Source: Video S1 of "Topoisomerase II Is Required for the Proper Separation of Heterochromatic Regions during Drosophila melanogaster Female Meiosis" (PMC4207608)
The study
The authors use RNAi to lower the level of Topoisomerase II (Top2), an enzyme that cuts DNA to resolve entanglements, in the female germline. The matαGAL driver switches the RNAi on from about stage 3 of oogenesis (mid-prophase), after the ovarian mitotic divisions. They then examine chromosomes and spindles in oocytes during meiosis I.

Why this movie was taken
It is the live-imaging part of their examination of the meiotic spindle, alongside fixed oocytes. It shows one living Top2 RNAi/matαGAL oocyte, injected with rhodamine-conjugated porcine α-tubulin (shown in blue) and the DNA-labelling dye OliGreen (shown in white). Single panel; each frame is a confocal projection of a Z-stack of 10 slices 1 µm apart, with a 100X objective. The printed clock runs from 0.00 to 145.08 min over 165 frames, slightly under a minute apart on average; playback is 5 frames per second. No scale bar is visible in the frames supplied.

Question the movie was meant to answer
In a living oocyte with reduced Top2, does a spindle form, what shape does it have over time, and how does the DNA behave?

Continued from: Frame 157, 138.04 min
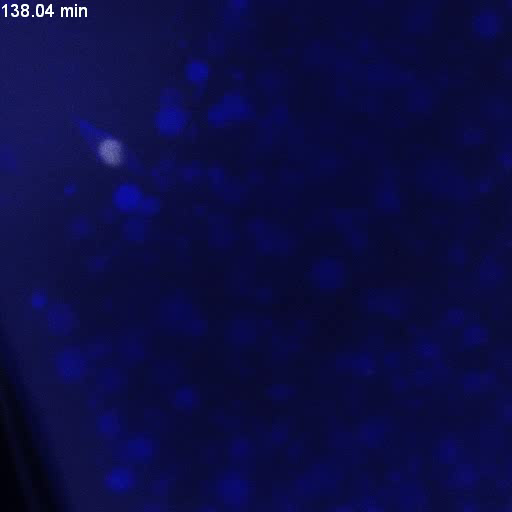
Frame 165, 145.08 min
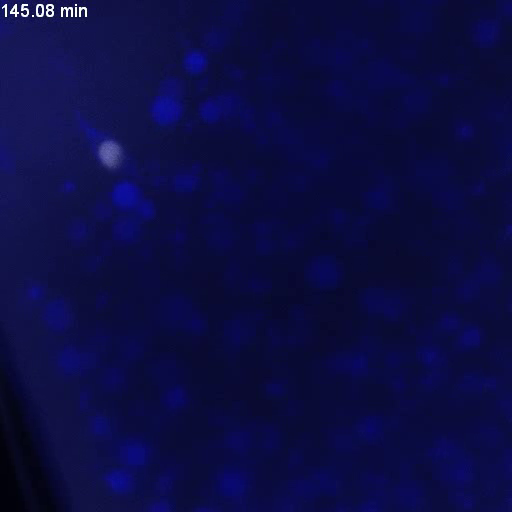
The oocyte ends the movie with its spindle still assembled but flexible. The outer half first tilts slightly, then swings back by about 10 to 15 degrees, mostly between 142 and 144 min, ending a little past its starting angle, and its tip curves. The karyosome barely moves, so this half bends relative to the chromosomes rather than the whole unit rotating. Local flow is a likely cause, since yolk granules drift edgeward past it, though microtubule remodelling could contribute. The inner half is now almost undetectable, through microtubule loss or focus, so bipolarity can no longer be confirmed.

Over 145 min, this oocyte with reduced Top2 built and long maintained a tapered bipolar spindle around one compact karyosome. Lack of homologue separation is expected at metaphase I arrest, so it says little about entanglement. Small achiasmate chromosomes can move poleward before this arrest in normal fly oocytes; none visibly did here. That is weak evidence for unresolved DNA connections, because in comparable live movies from another study 14 of 17 oocytes, with Top2 not lowered and achiasmate X chromosomes, also kept their chromosomes as a single mass through spindle assembly and the imaging that followed (PMC2615114).

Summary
A fly oocyte builds its meiosis I spindle without centrosomes: chromosomes promote microtubule assembly, and motors bundle the microtubules and taper the poles. This oocyte begins with a compact karyosome in a sharply bounded nuclear territory that lacks the cytoplasm's OliGreen haze but already contains tubulin, so its envelope is probably leaky. The border blurs by about 2 min and the haze fills in by about 4 to 5 min, marking envelope rupture. The karyosome leaves view, probably through a depth change, and returns at 7.47 min as one mass with a tubulin halo and a one-sided wedge. The wedge enriches from about 9 to 11 min, an opposite half grows, and a bipolar lens is clear by 18 min. Both ends taper by about 27 min. Between about 45 and 82 min the spindle shortens by over a quarter and slims, but stays bipolar; in normal oocytes the spindle also contracts after the chromosomes gather at its middle (PMC2615114). It then fluctuates in length. By 145 min one half is nearly undetectable and the other has swung and curved. Whenever it is in view, the DNA is one compact mass, without visible projections or separation.

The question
The movie answers this partly. It shows clearly that a spindle can form in this Top2 RNAi oocyte: the one-sided array at 7.47 min becomes a tapered, bipolar spindle by 28.63 min and is shorter and slimmer, but still bipolar, at 82.29 min. Wild-type spindles imaged with the same labels are also stable for over an hour (PMC3154956), so this one shows no obvious defect in forming or holding its shape. Whether it is bipolar at 145.08 min is uncertain, because signal or focus is lost. The DNA remains a single mass near mid-spindle for most of the movie, and no small chromosomes visibly move poleward. That could fit unresolved connections, but most oocytes with Top2 not lowered in comparable movies behaved the same way (PMC2615114), and metaphase I arrest keeps the main mass together. Without a control, a measure of Top2 loss or labels for individual chromosomes, the movie cannot assign the DNA's behaviour to Top2.

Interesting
1. One spindle half forms first. Chromosomes may start microtubule assembly unevenly, with motors later balancing the halves. I am fairly sure of the delay, less so of its cause, because depth shifted near 7.5 min. Labelling growing plus ends and poles in deeper stacks, in control and RNAi oocytes, would test it.

2. The karyosome's outline halves in area and becomes smoother between 7.47 and about 37 min, as the spindle assembles and matures, and then stays nearly constant for more than an hour. Chromosomes may be compacting or being pressed together by microtubules; rotation or focus could look similar, but bleaching does not fit, since the DNA signal rises meanwhile. Confidence is high for the change and low for the cause. A fluorescent histone, volume measurements and microtubule depolymerisation would help separate these.

3. The chromosomes and spindle do not move as one rigid unit. The karyosome's long axis turns by 30 to 40 degrees several times while the spindle turns by about 10 degrees or less, and late on one half bends while the karyosome barely moves. The spindle also does not simply follow the yolk granules. The chromosome mass may roll within a flexible, loosely anchored array, or the two may feel different currents. Confidence is moderate for the differing motion, because the karyosome is only slightly oval, and low for anchorage. Tracking kinetochores and poles in three dimensions, with actin or microtubules perturbed after assembly, could test it.

